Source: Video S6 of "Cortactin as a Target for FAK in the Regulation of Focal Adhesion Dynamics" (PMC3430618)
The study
The authors take mouse embryo fibroblasts lacking FAK, put back normal or mutant GFP-tagged FAK, and test how FAK and the actin-binding protein cortactin affect focal adhesions (sites where the cell attaches to the matrix) and cell movement.

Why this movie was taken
It is the wild-type condition in a series combining different FAK and cortactin versions. FAK-null fibroblasts stably expressing wild-type GFP-FAK (green, used as a marker of focal adhesions) were transfected with wild-type RFP-cortactin (red); cells without red may be untransfected. Cells were plated sparsely on fibronectin-coated glass, serum starved, then given growth medium with 50 ng/ml EGF and filmed during random migration. Spinning disc confocal, 60x objective, single panel with both colours merged, one image every 2 min for about 1 h (32 frames in the file). No clock or scale bar is visible in the first and last frames.

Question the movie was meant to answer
Where are FAK and cortactin in the cell over time, how long do individual adhesions last, and how does the cell move?

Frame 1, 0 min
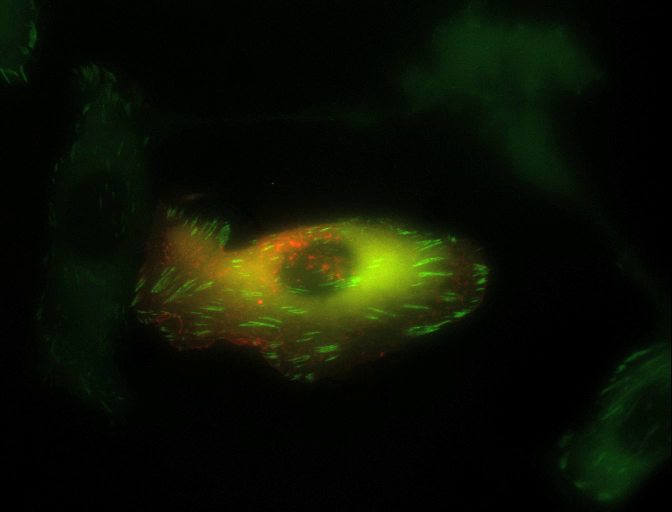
The central fibroblast grips fibronectin through integrins, whose clustered tails recruit FAK and couple to contractile actin bundles. To move, it must push actin-rich protrusions forward, anchor them with new adhesions, and dismantle old ones. From other work, FAK signalling with Src promotes adhesion turnover, while cortactin, a Src substrate, stabilises Arp2/3-branched actin in lamellipodia and on endosomes. The experiment asks how the two cooperate, here with both proteins wild type and EGF driving motility.

At the start the cell is well spread and firmly attached, without one clear front. GFP-FAK marks many elongated adhesions, at both ends and beneath the cell body. Most lie roughly along the long axis, as expected if stress fibres pull on them, so many are probably mature. A diffuse FAK pool fills the thick cytoplasm beside the nucleus, which largely excludes it.

RFP-cortactin sits mostly elsewhere: in a thin, ruffle-like band along one flank of the broad end, probably branched actin at an active edge, and in puncta clustered around and over the nucleus, probably endosomes. Fainter puncta lie near the rounded opposite end. The adhesions show no obvious cortactin enrichment. The neighbours show FAK without detectable RFP-cortactin, so they are probably untransfected. Adhesion lifetimes and direction of travel cannot be judged yet.

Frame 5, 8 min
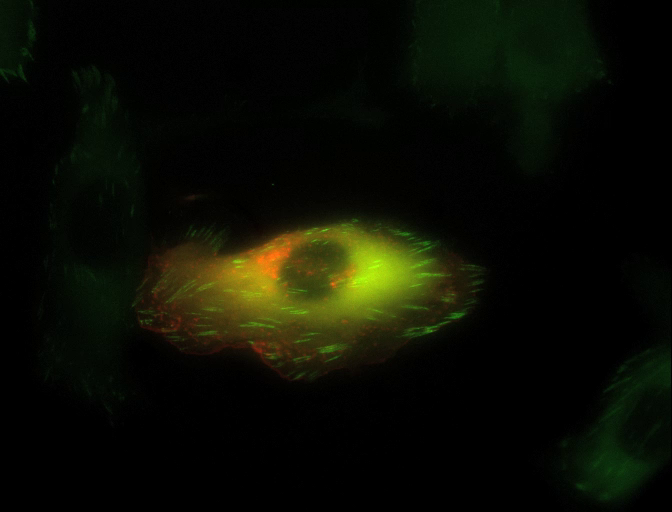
The cell is starting to polarise locally, withdrawing one lobe while its opposite flank pushes out, without yet moving as a whole. On the upper side of the broad end, cytoplasm thins and pulls back, and the GFP-FAK adhesions there fall to about a third of their starting signal while those under the cell body lose only about a fifth. Contraction and adhesion disassembly probably act together here; general bleaching would explain only the smaller loss.

On the lower flank, the RFP-cortactin band persists and extends around the blunt corner as the edge creeps outward slightly, consistent with Arp2/3-driven protrusion. Many adhesions behind it keep their positions for all 8 min, so they last at least that long. The rounded end also begins to draw in, and its tip adhesions become thinner streaks pointing inward, suggesting tension there.

Cortactin puncta shift between frames and gather beside the nucleus, which fits mobile endosomes. The upper neighbour, thick and rounded at first, loses its long thin tail within about 4 min and by 8 min shows a cleft between two bodies. It is probably a pair of sister cells respreading after division, with the tail a retraction fibre, though two overlapping cells would look similar.

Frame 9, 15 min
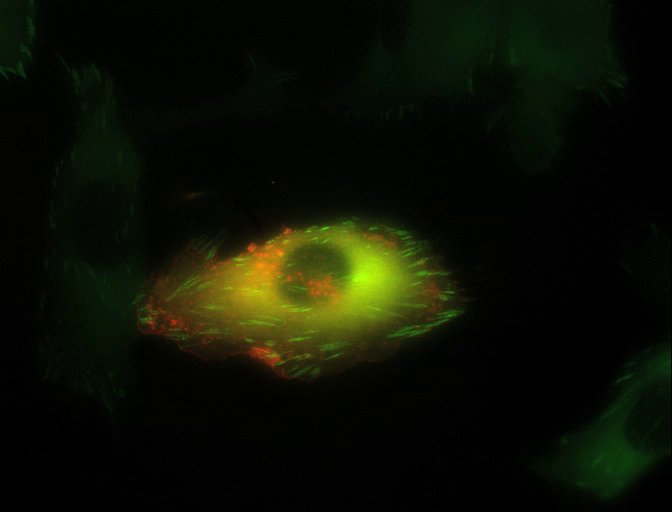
The cell is drawing in its rounded end while its lower flank keeps creeping outward, so it reshapes without a sustained front. The outermost adhesions at the rounded end lose GFP-FAK, leaving faint streaks as the cytoplasm withdraws between about 10 and 15 min. Contraction paired with adhesion disassembly would explain this. Several adhesions beneath the lower cell body remain in place, giving them lifetimes of at least 15 min; turnover is therefore local, not cell-wide.

Cortactin still lines the lower flank and thickens into a patch at its notch by 15 min. The edge there gains only about a tenth of a nuclear length, no faster than before, so much of the branched actin may be feeding ruffling rather than advance. The perinuclear cortactin cluster breaks into distinct puncta, many collecting over the nucleus from 14 min. Endosome traffic is likely, but small dorsal ruffles or a focus shift could contribute. Two further cortactin spots appear right at the upper margin at 15 min, and could be endosomes or new protrusions.

The upper pair of neighbours flattens and the cleft opens into a gap. Each cell forms FAK-positive adhesions along its new edges, and one spreads a lamella sideways.

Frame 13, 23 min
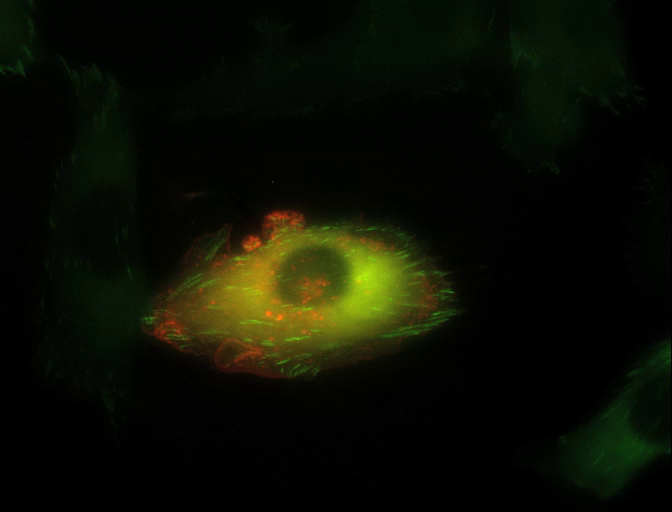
The cell is switching on new sites of actin assembly, still without choosing a single front. At the upper margin beside the nucleus, two small cortactin spots present at 15 min grow steadily into rounded, cortactin-filled lobes, the larger expanding most from 19 to 23 min, so those spots were budding protrusions rather than endosomes. Their slow growth and internal cortactin suggest Arp2/3-driven ruffles more than pressure-driven blebs. Both lobes contain small FAK-positive specks intermixed with the cortactin. These could be nascent adhesions or simply FAK in folded, thicker ruffles, so anchorage to fibronectin is uncertain.

The lower flank, creeping until now, advances about twice as far as in the previous interval: a thin, cortactin-rimmed sheet fills its notch by 23 min, ahead of the older patch. Adhesions at its corner and several beneath the body persist, implying lifetimes of at least 23 min for some. In the withdrawn upper lobe, surviving adhesions align within a narrow, cortactin-edged point, probably under tension.

Both ends draw in slightly while the nucleus hardly moves. Brighter cortactin puncta, probably endosomes, appear between the nucleus and the lower flank.

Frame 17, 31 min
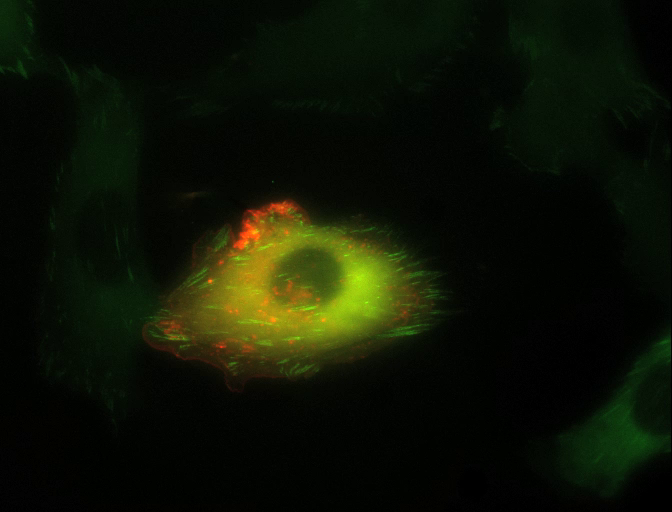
The cell is consolidating its new actin assembly and beginning to shift toward its broad end. The two lobes above the nucleus join by about 25 min into one irregular sheet, and cortactin then becomes strongly concentrated along it, most where the smaller lobe stood. Sustained Arp2/3 branching and ruffle folding probably both contribute. The FAK-positive specks inside the sheet sharpen into short streaks by 27-29 min, which makes nascent adhesions the likelier reading.

The lower sheet fails to advance as a broad front, narrowing by 27 min to a small cortactin-rimmed point. A thin cortactin-edged sheet instead rounds out the neighbouring corner, ahead of its adhesions.

The rounded end keeps withdrawing, its tip adhesions thinning into fainter streaks. The long adhesion bundle there, whose outer end had stayed fixed until about 27 min, now shortens from that outer end. The nucleus shifts only slightly away from it. That fits rear release, though not yet committed migration. The adhesion cluster at the lower margin persists throughout, showing turnover remains local.

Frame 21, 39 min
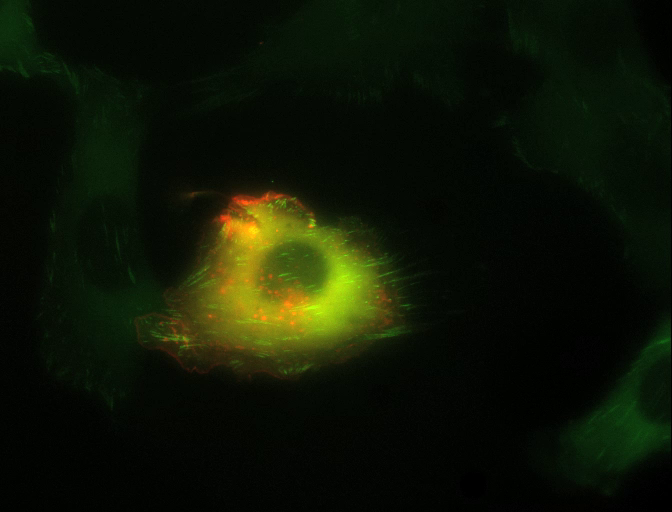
The cell now looks more committed to moving, with the upper sheet becoming an anchored front as the opposite end lets go. Along the sheet's margin facing the rounded end, short GFP-FAK adhesions grow more distinct just behind a cortactin rim from 35 min, strengthening the nascent-adhesion reading. On its other side, cortactin packs into a dense patch by 35 min, then loosens by 39 min as thicker cytoplasm fills in behind it. Ruffles folding back into the cell would probably explain this. The old upper lobe merges with this side of the sheet, and its thin cortactin-edged lamella draws in by 39 min.

The rounded end retracts steadily, leaving thin FAK-positive streaks beyond the cytoplasm, probably retraction fibres or adhesion remnants. Adhesions at that edge begin to slide inward with it. The nucleus moves the same way, toward the broad end and upper sheet, while adhesions beneath it stay nearly fixed; the cell body is therefore sliding over gripped sites.

The lower point withdraws by 35 min, replaced by a low, scalloped cortactin rim, and the broad tip gains only slightly, so competing fronts persist. Cortactin puncta, probably endosomes, gather on the nucleus's lower-flank side.

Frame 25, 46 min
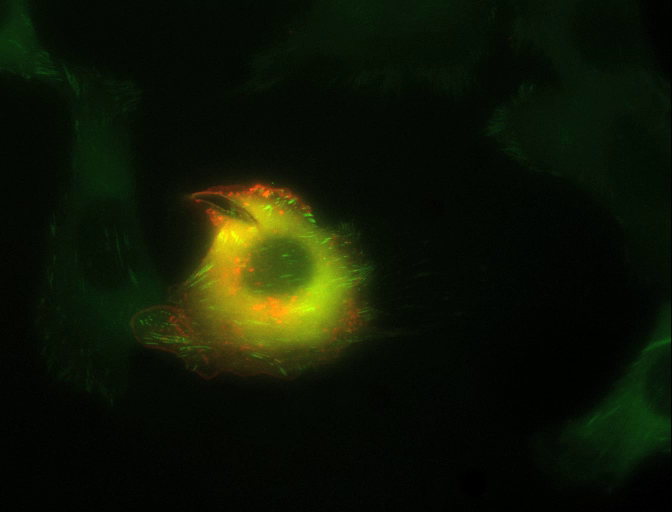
The cell is now sliding bodily off its rounded end, with rear release outpacing the fronts. FAK-rich cytoplasm there withdraws throughout, and the rear adhesions slide inward with the edge, losing about half their GFP-FAK by 45 min and leaving faint, stationary streaks on the fibronectin. In other cells, local bursts of contractility make adhesions slide inward as they disassemble (PMC11217342), and the same probably happens here. The nucleus moves toward the broad end over adhesions that stay put.

In the upper sheet, the dense cortactin patch divides from 41 min as a slit widens between sheet and body. One arm of cortactin-edged cytoplasm extends along the thin fibre already there and another along the slit's body side; by 45 min they meet in a cortactin-rimmed beak. The slit could be a true gap or a very thin fold. Short adhesions along the margin facing the rounded end hold position and enlarge, suggesting maturation under tension.

Between beak and broad tip the edge becomes a smooth inward curve, and the FAK streaks anchoring it brighten, as expected for a tension-bearing arc. The broad tip rounds out only slightly. Cortactin puncta, probably endosomes, condense beside the nucleus by 45 min. One neighbour, without detectable RFP-cortactin, pushes out a fan-shaped lamella with FAK adhesions.

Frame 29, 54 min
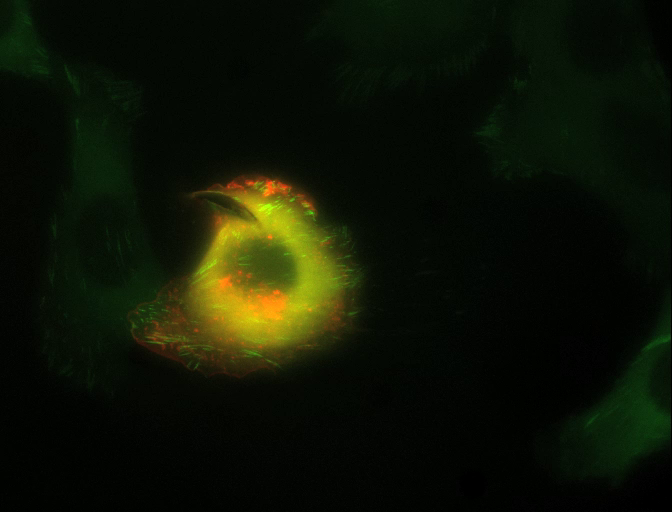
The cell is now turning its broad end into a wider, anchored front while the rear keeps creeping in. The narrow lobe at the broad tip barely extends. Instead, cortactin-edged lamella fills the recesses on both sides of it, most clearly by 54 min, and small GFP-FAK adhesions spread through the new area. Arp2/3-driven protrusion followed by adhesion assembly would explain this. The tip may be limited by the neighbour it appears to touch.

In the upper sheet, FAK adhesions behind the ruffling cortactin margin cover more area without becoming much brighter, supporting growth and maturation under load. New FAK spots also appear and brighten among the cortactin ruffles themselves, so anchorage is spreading outward into the ruffling margin. The beak stops growing and its cortactin rim fades from about 50 min, weakening the idea that the fibre served as a track; the cortactin patch across the slit compacts, then fades.

The nucleus shifts toward the broad end by about a quarter of its length, now faster than the rear edge, while rear adhesions shorten or dim more gradually than before. Cortactin puncta, probably endosomes, gather into a larger cluster beside the nucleus. One of the upper neighbours withdraws one side of its lamella.

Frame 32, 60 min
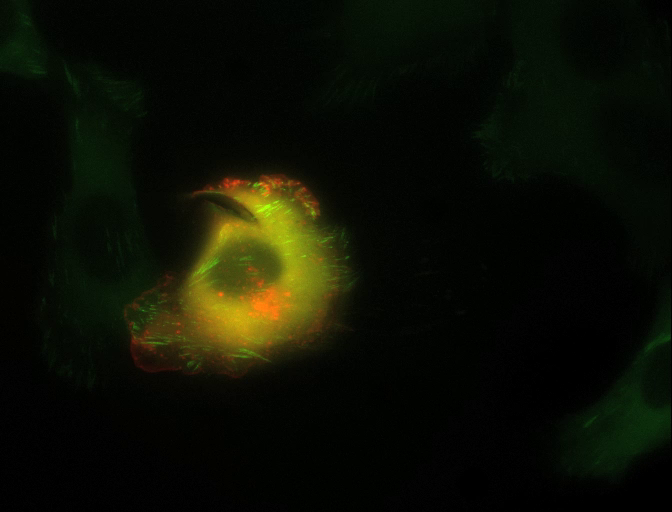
The cell ends the hour pushing a new front out beside its broad tip and pulling its nucleus toward it. From 56 min, a smooth cortactin-rimmed lamella swells from the lower corner, fastest by 60 min. It overtakes the older adhesions but as yet contains few of its own, so actin assembly leads and anchorage follows, as in the earlier lamella. The tip touching the neighbour gains little.

The nucleus slides toward this front by about a fifth of its length, as fast as at any time in the movie, while FAK streaks beneath it stay put, so the body is still gliding over gripped sites. Rear adhesions persist as the edge creeps in at about the same slow pace as in the previous interval; the nucleus is therefore advancing faster than the rear is released, probably drawn by tension inside the cell.

In the upper sheet, FAK spots among the cortactin ruffles rearrange and interleave with them by 60 min, with little further gain in total area. Ruffling and anchorage share this margin, though cortactin still does not simply mirror FAK. Cortactin puncta beside the nucleus compact, then loosen, consistent with mobile endosomes.

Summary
The fibroblast moves by combining integrin-anchored adhesions, marked by GFP-FAK, with cortactin-marked protrusions, probably built from Arp2/3-branched actin. In this cell the two were mostly separated in space, and protrusion often came first. At 0 min the cell was elongated, gripped at both ends, and had no single front. By 8-15 min it withdrew one lobe and began losing adhesions at its rounded end, while its lower flank ruffled and crept outward. From 15 to 31 min, cortactin spots above the nucleus grew into a ruffling sheet whose FAK specks became clear adhesions by about 39 min. The rounded end retracted most from 31 to 46 min; its adhesions slid inward, leaving faint FAK streaks behind, and the nucleus slid toward the broad end over adhesions that stayed put. After 46 min rear release slowed and lamella spread beside the broad tip. The tip itself hardly advanced, so the cell became shorter and looks thicker, probably through contraction.

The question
The movie answers it partly. Location is clearest: FAK marks elongated adhesions plus a diffuse cytoplasmic pool. Cortactin marks ruffling edges and perinuclear puncta. At adhesions under the body the cortactin channel is no stronger than spill from GFP-FAK would give, judging by neighbours without RFP; FAK specks in the young upper sheet, by contrast, lay within cortactin (23-31 min). Lifetimes differ by place: single streaks beneath the body stayed at fixed positions for about 45-50 min, the lower-margin cluster remodelled and was gone by about 46 min, and outer adhesions at the rounded end were lost by 10-15 min. Thick cytoplasm, dimming and 2-min sampling limit tracking. Movement is mainly rear retraction: the rear edge came in by nearly two nuclear lengths, the nucleus moved about one, almost all after 31 min, and the broad tip gained under a fifth. One cell without a scale bar gives no typical speed, and wild type alone cannot show FAK's or cortactin's roles.

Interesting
1. The slit in the upper sheet (46, 60 min) lies along a faint dark line and fibre that are there from the start. Two arms of the cell grew along its sides and met at the fibre by 45 min, so the sheet probably grew around a fixed obstacle or non-adhesive scratch, rather than tearing or folding. I am fairly sure. Transmitted light, z-stacks and labelled or micropatterned fibronectin would test this.

2. The broad tip stalls where it meets an untransfected neighbour, while lamella grows beside it (46-60 min). Contact inhibition could be steering protrusion. In neural crest cells, however, contact makes nearby adhesions disassemble within about a minute (PMC5988567), whereas here small adhesions multiplied in the tip. The cells were also already touching or nearly so at the start. I am unsure; tension or chance would also fit. Comparing isolated and touching cells, with a membrane label and Rac activity reporter, would help.

3. Perinuclear cortactin puncta repeatedly disperse and regather, ending as a large cluster beside the nucleus. They could be endosomes recycling integrins or EGF receptor; other work also links cortactin to late endosomes and the Golgi (PMC6199335). In this study's cortactin-3YE movie the puncta look mostly more scattered, but that is one other cell. I am moderately sure they are vesicles, but their cargo is unknown, and RFP-cortactin overexpression could create aggregates. Endogenous cortactin staining with Rab5, Rab7, Rab11, a Golgi marker and labelled EGF, plus faster imaging, would test this.

